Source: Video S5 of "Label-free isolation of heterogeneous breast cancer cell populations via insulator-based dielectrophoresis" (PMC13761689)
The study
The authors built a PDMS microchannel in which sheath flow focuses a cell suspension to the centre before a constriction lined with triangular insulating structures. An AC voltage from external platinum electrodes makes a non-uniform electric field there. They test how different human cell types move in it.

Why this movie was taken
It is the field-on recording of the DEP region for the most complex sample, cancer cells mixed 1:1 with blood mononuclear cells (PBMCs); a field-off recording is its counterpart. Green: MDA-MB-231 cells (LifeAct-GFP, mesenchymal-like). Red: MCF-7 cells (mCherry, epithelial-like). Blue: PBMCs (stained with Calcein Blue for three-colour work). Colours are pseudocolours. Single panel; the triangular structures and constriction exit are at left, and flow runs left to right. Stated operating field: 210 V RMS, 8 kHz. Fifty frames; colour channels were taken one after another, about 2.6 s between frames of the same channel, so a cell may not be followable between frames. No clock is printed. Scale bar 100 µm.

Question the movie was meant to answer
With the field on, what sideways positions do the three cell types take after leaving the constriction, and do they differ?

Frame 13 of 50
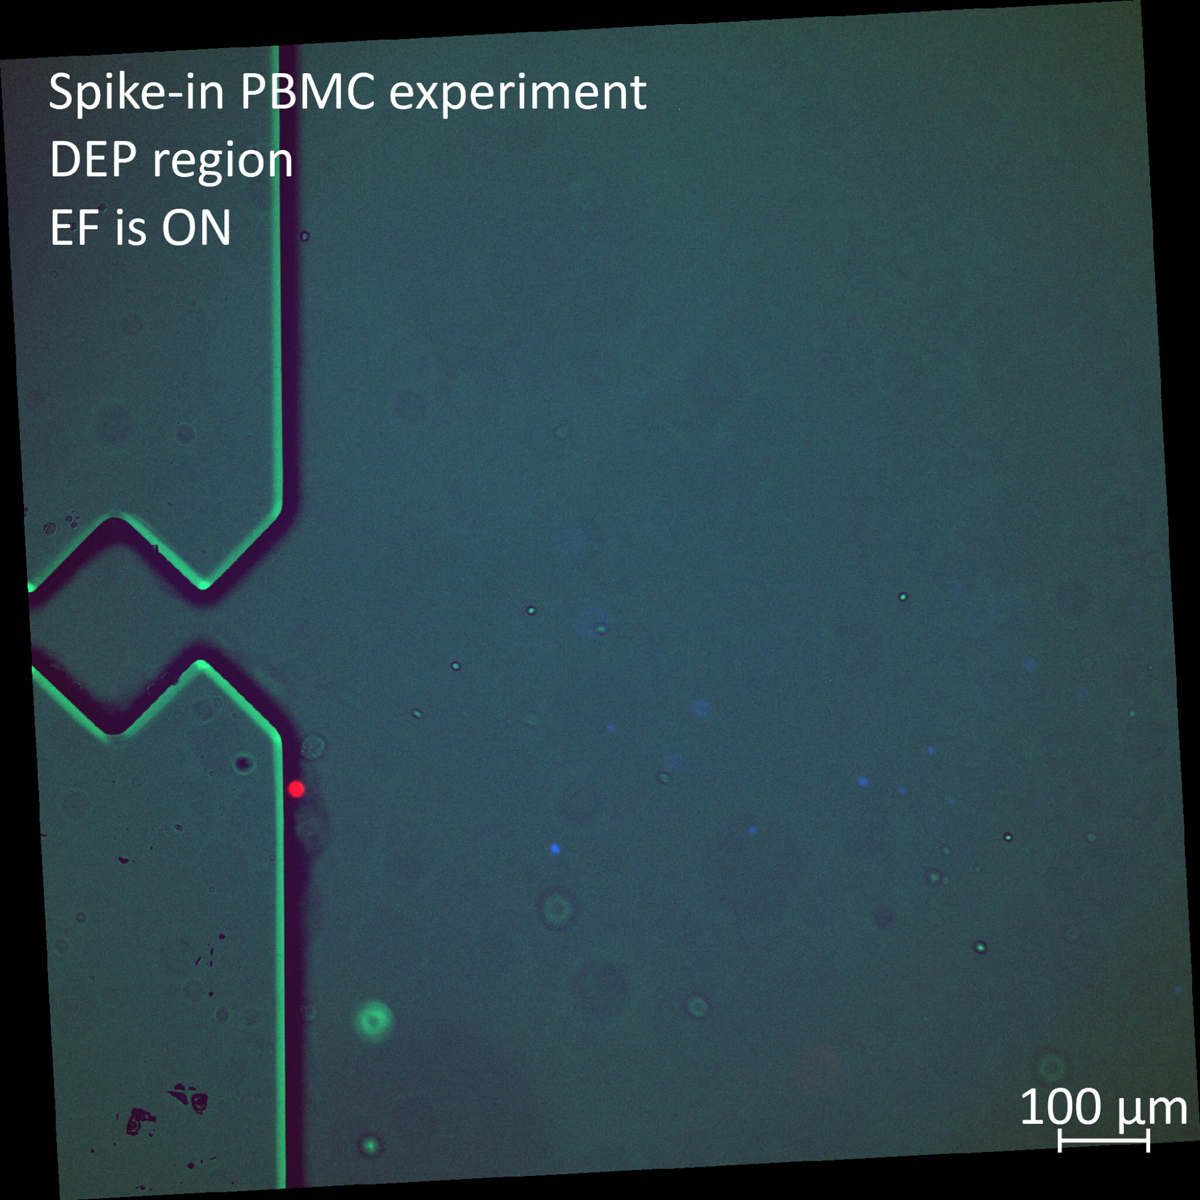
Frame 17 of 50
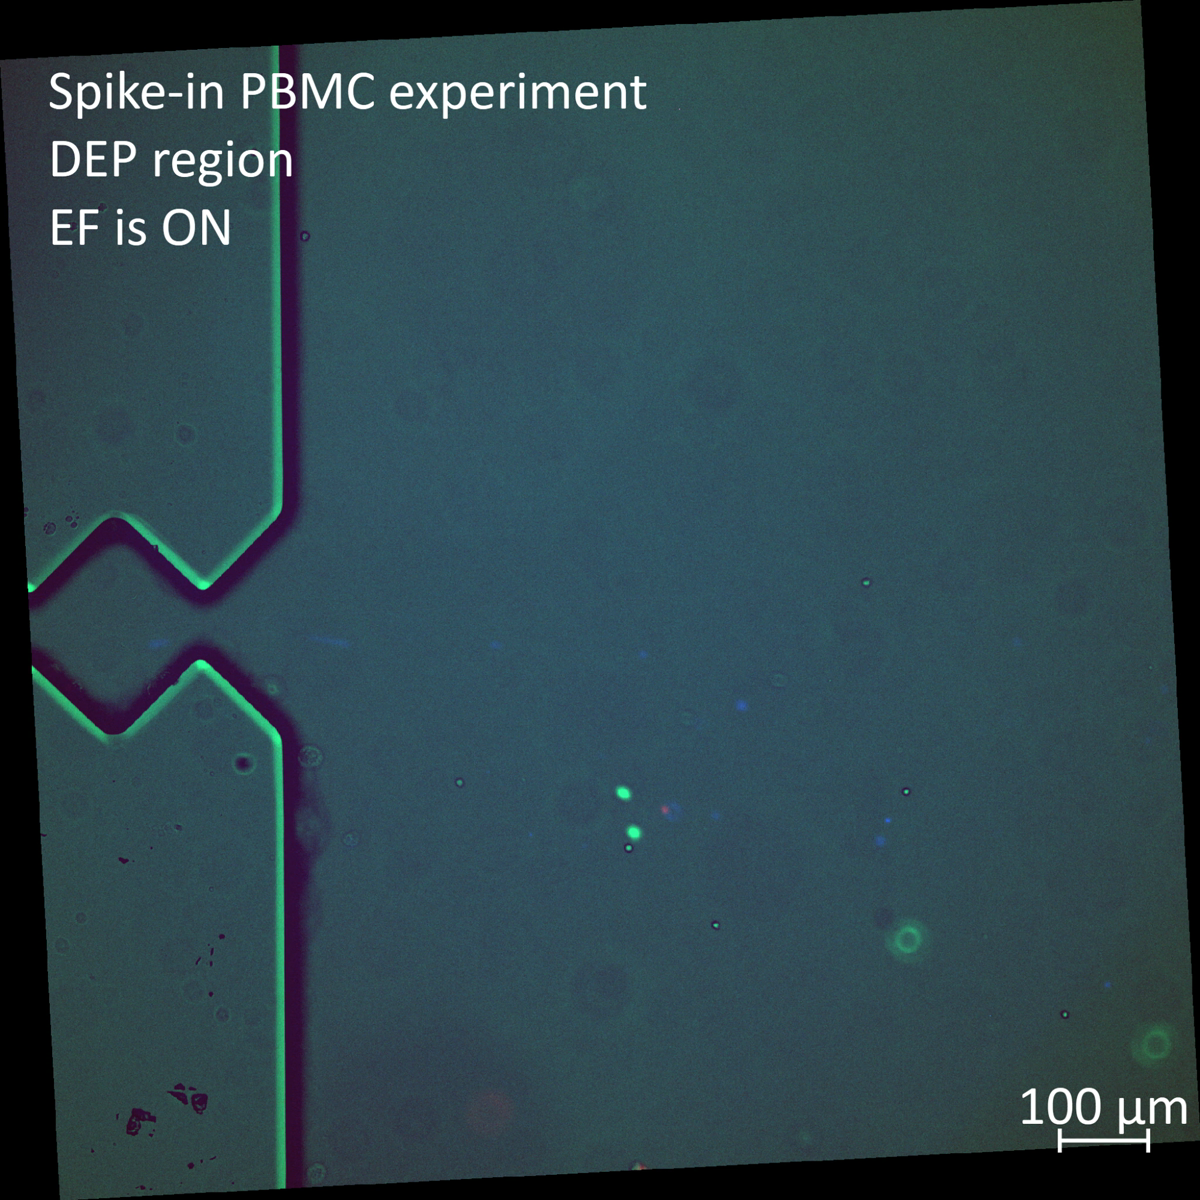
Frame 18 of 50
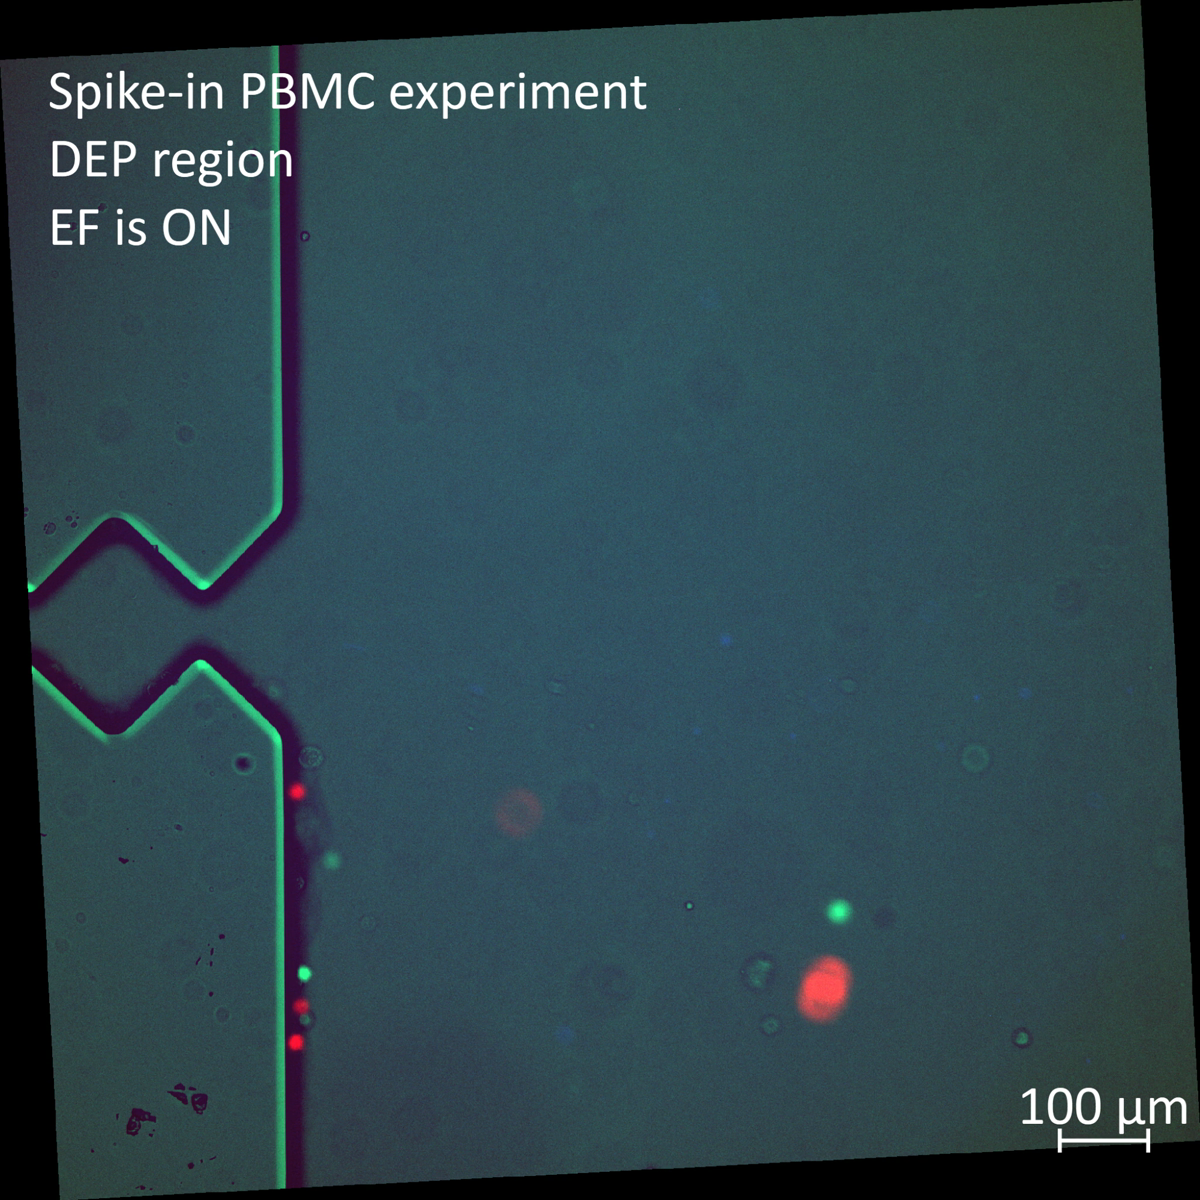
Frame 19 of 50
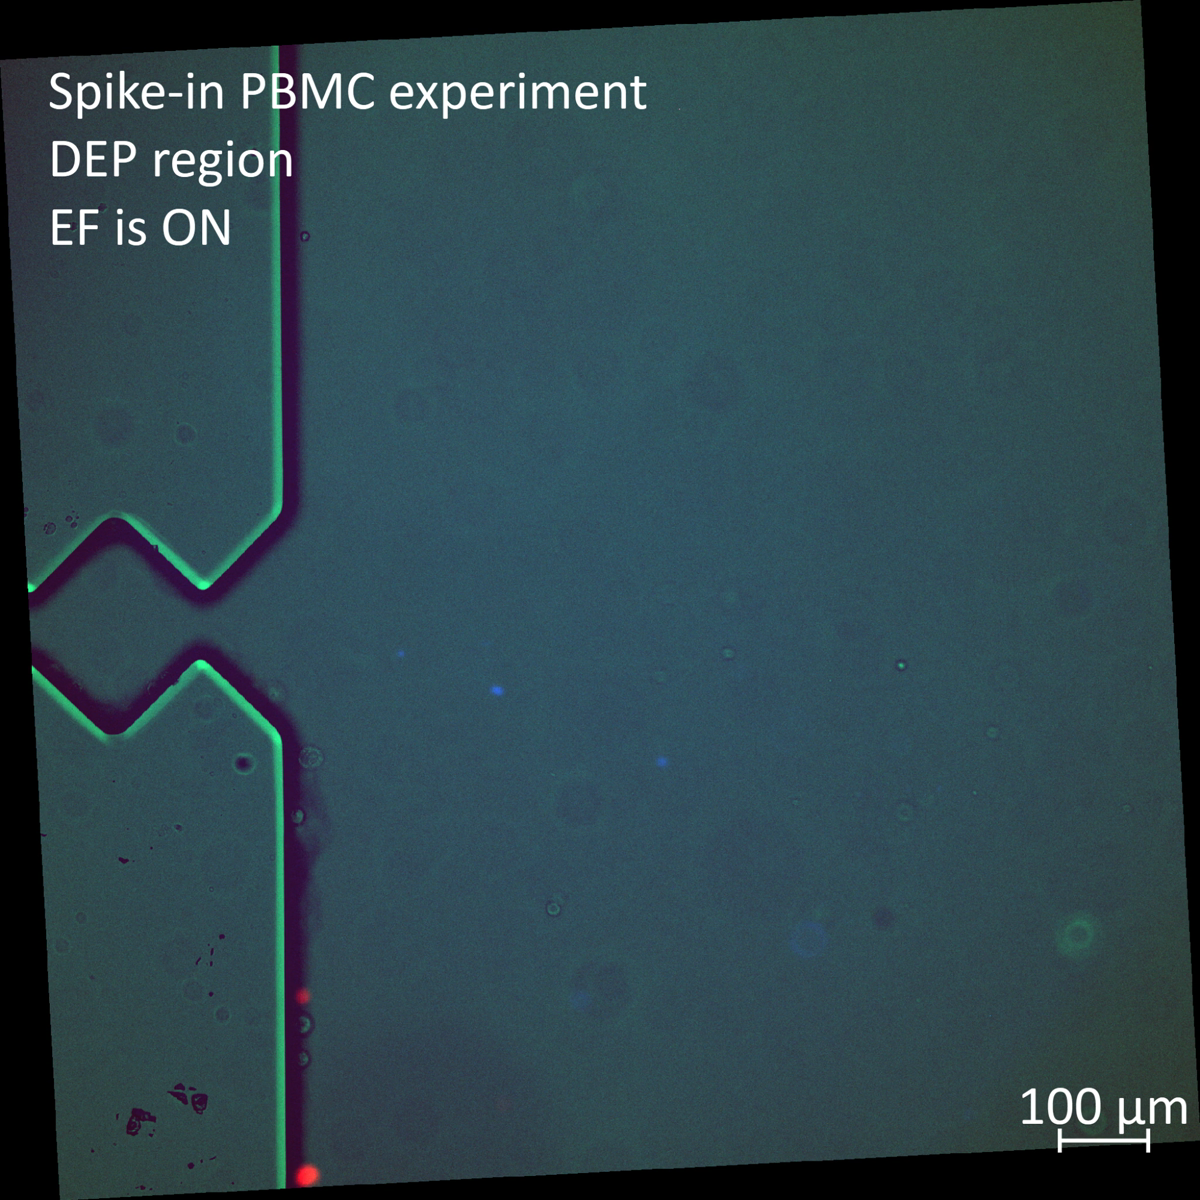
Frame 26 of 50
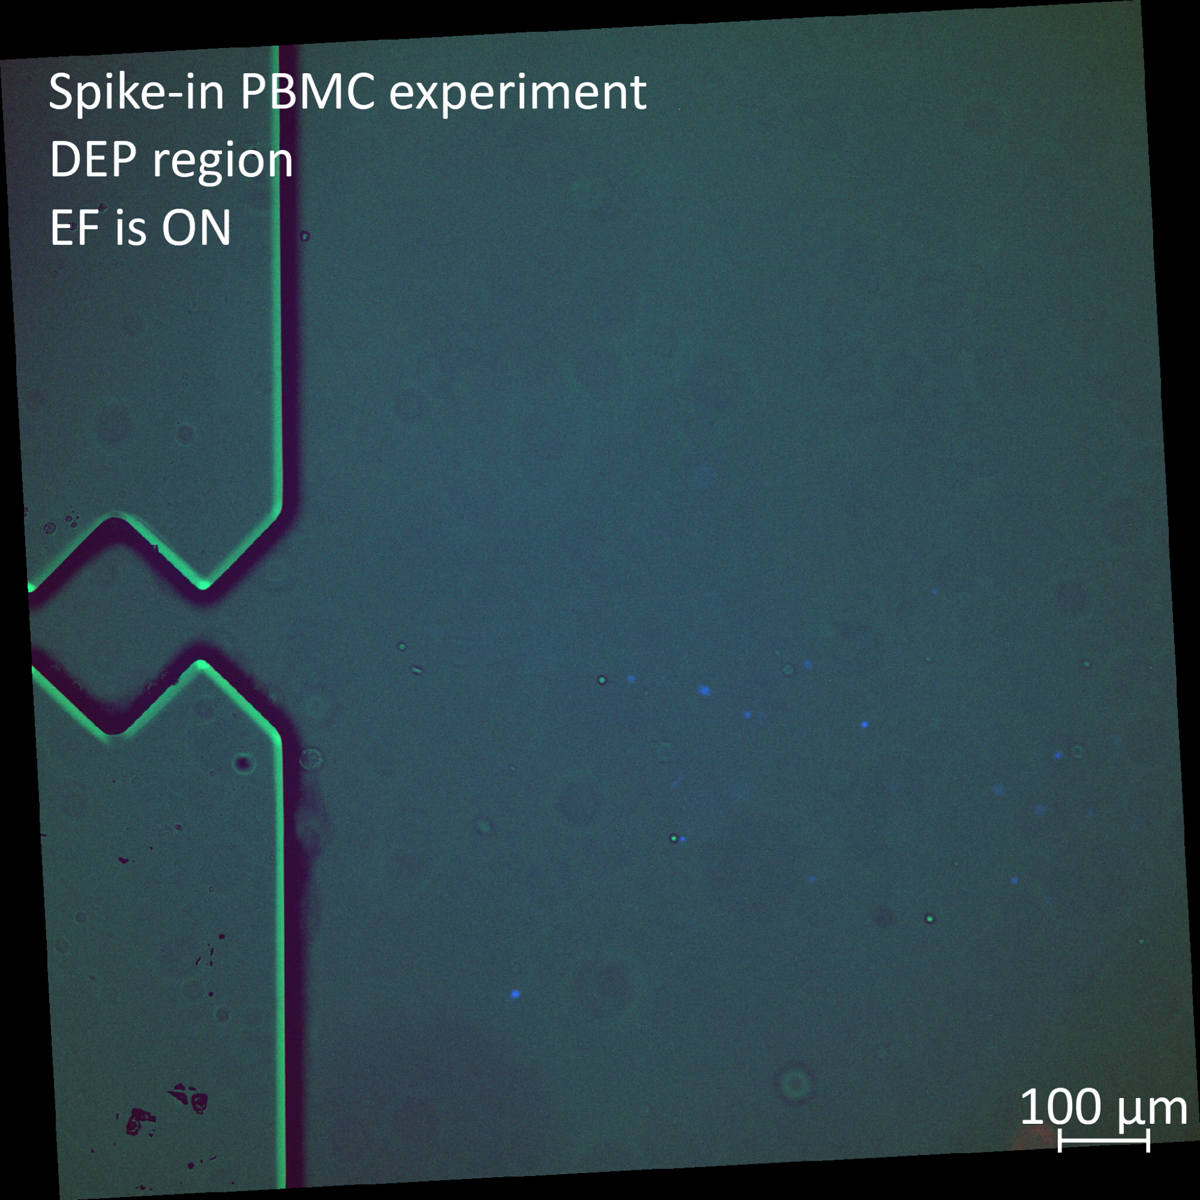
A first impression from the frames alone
One permeabilised MCF-7 cell swells, slides a short way and then stays fixed to the end. Seen: the outline stays while mCherry is lost in frames 10-12, grows from about 14 to 22 µm, slides about 20 µm and persists through frame 50 while other cells pass. Established: a leaky membrane lets in ions and water, so osmotic swelling follows. Inference: it is probably adherent, since a body that has lost its membrane barrier should feel a different, probably weaker, DEP force. This gives a single-cell record of field injury and surface fouling.

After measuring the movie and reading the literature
A cancer cell leaks and stops at sorter wall
At a voltage said to leave cells looking intact, one breast cancer cell held at the outlet corner of an electric cell sorter lost its red protein within about two frames (roughly 5 s), seemed to swell modestly, slid about one cell width and stayed put to the end; two other bodies probably did the same, but what held them there was not tested.

Three things could not be tested: what happens when the field is switched off with flow on, whether a membrane dye enters, and whether a coating prevents sticking. Cause and adhesion are therefore inferences, and the sequence rests on one followed cell.

What is seen: a red MCF-7 cell is at rest just past the outlet corner in frames 9-11. Mean red on its free side goes 207, 200, 68, 50 against a background of 49 in frames 9-12. Frame 11 shows a dim red shell and a red plume along the wall, and the refractile look of an intact cell is lost in the same step. A touching red neighbour may add to the plume. This is leakage, not bleaching or replacement.

The outline also grows, less than first stated. Circle fits give 19-20 µm before, about 25-27 µm at the peak and about 23 µm afterwards. A second edge measure falls back to 18-19 µm in frames 14-16 and ends at 21 µm. Swelling is likely but small, and flattening or contrast change may contribute. The body moves about 22 µm, mostly in frames 11-15, and shows no displacement in frames 34-50. Fixed marks exclude drift and focus change.

Two other bodies probably lose red and leave fixed outlines, in frames 16-17 and 24-26. The first has its red off-centre and may be a neighbour's; the second is out of focus and has no clear plume. Red in the wall strip also rises in frames 5-6, from cells on the upstream slope.

In the field-off spike-in movie the wall shows no plume in 50 frames and no fixed outline near the corner; one flagged object far downstream was not inspected. In the other field-on movie, 1 of 30 frames has a probable streak, but no fixed remnant is seen, so sticking does not repeat in the one movie that could show it.

Electrical membrane failure is the best explanation. My estimate exceeds 1 V only at the tips, not at the corner, so injury would have begun upstream. Field holding of the remnant is not excluded.

The paper reports such leakage at 350 V RMS and says it was not apparent at 210 V (Fig. S4). This movie is stated to be at 210 V. AC rupture of DEP-held MCF-7 cells is known. What remains is a new case of a known kind, without a rate: a caution about the operating window and about counts that rely on the label.

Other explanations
1. Bleaching: under 3%. A plume leaves the cell; other red cells stay bright nearby in frames 13 and 18.
2. Red cell left and an unlabelled cell took its place: about 3% for the followed cell (unchanged centre, intermediate shell). For the second body about 35%, because its red is off-centre.
3. Focus change or fixed wall mark: under 2%.
4. Mechanical or sucrose-buffer fragility, or contact with the neighbouring cell, rather than field: about 15%. Fluorescence-negative outlines are also seen field-off, so some cells may be compromised beforehand; against it, S6 has no plume and no wall arrest. But the field also brings cells to the wall, so S6 does not separate field damage from wall contact.
5. DEP holding of the remnant: about 35%. Needs a field-off step, not available.
6. Apparent swelling from flattening or changed contrast: about 40%, at least as a contributor, since the two edge measures disagree in frames 14-16.

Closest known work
Nearest: PMC13761689 (source, opened): MCF-7 mCherry leakage in the same device at 350 V RMS. Same: red along the wall. Differs: said not apparent at 210 V; no single-cell sequence, size or sticking.
PMC11118139 (opened): MCF-7 cells brought to a positive-DEP position and ruptured by a ramped 41 kHz field; rupture read from single-cell brightness; says pores can lead to swelling or rupture. Differs: microelectrodes, deliberate ramp, no protein leak or later fate in flow.
PMC6523307 (opened): flow-through AC lysis of blood cells; a few wall-adhered cells remained, which its authors think adhered before lysis.
Listings only, not opened: PMC7230867, PMC8581963, PMC10294288, PMC8645848.
What is left as new: one timed leak-then-stop sequence at the stated operating voltage of this sorter. The mechanism is known.

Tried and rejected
Automatic segmentation of the outline failed in most frames; replaced by circle fits checked by eye.
Red-disc half-max radius not used for swelling because frames 8-9 are partly saturated.
S2 plume baseline drifts from -0.8 to +1.0, so it is not a quantitative control.
The persistent-object search also flagged 4 objects in field-off S6: (193,579), (235,688) and (64,692) lie on or near structure edges, where a wall-edge shift shows in the difference map; (1081,654) is far downstream and was not inspected. In S5 the flagged (280,569), (276,732) and (283,788) are likewise at wall edges and are not counted as remnants.
S7 does not view the corner. Bleaching, focus, drift and cell replacement were tested and set aside for the followed cell.

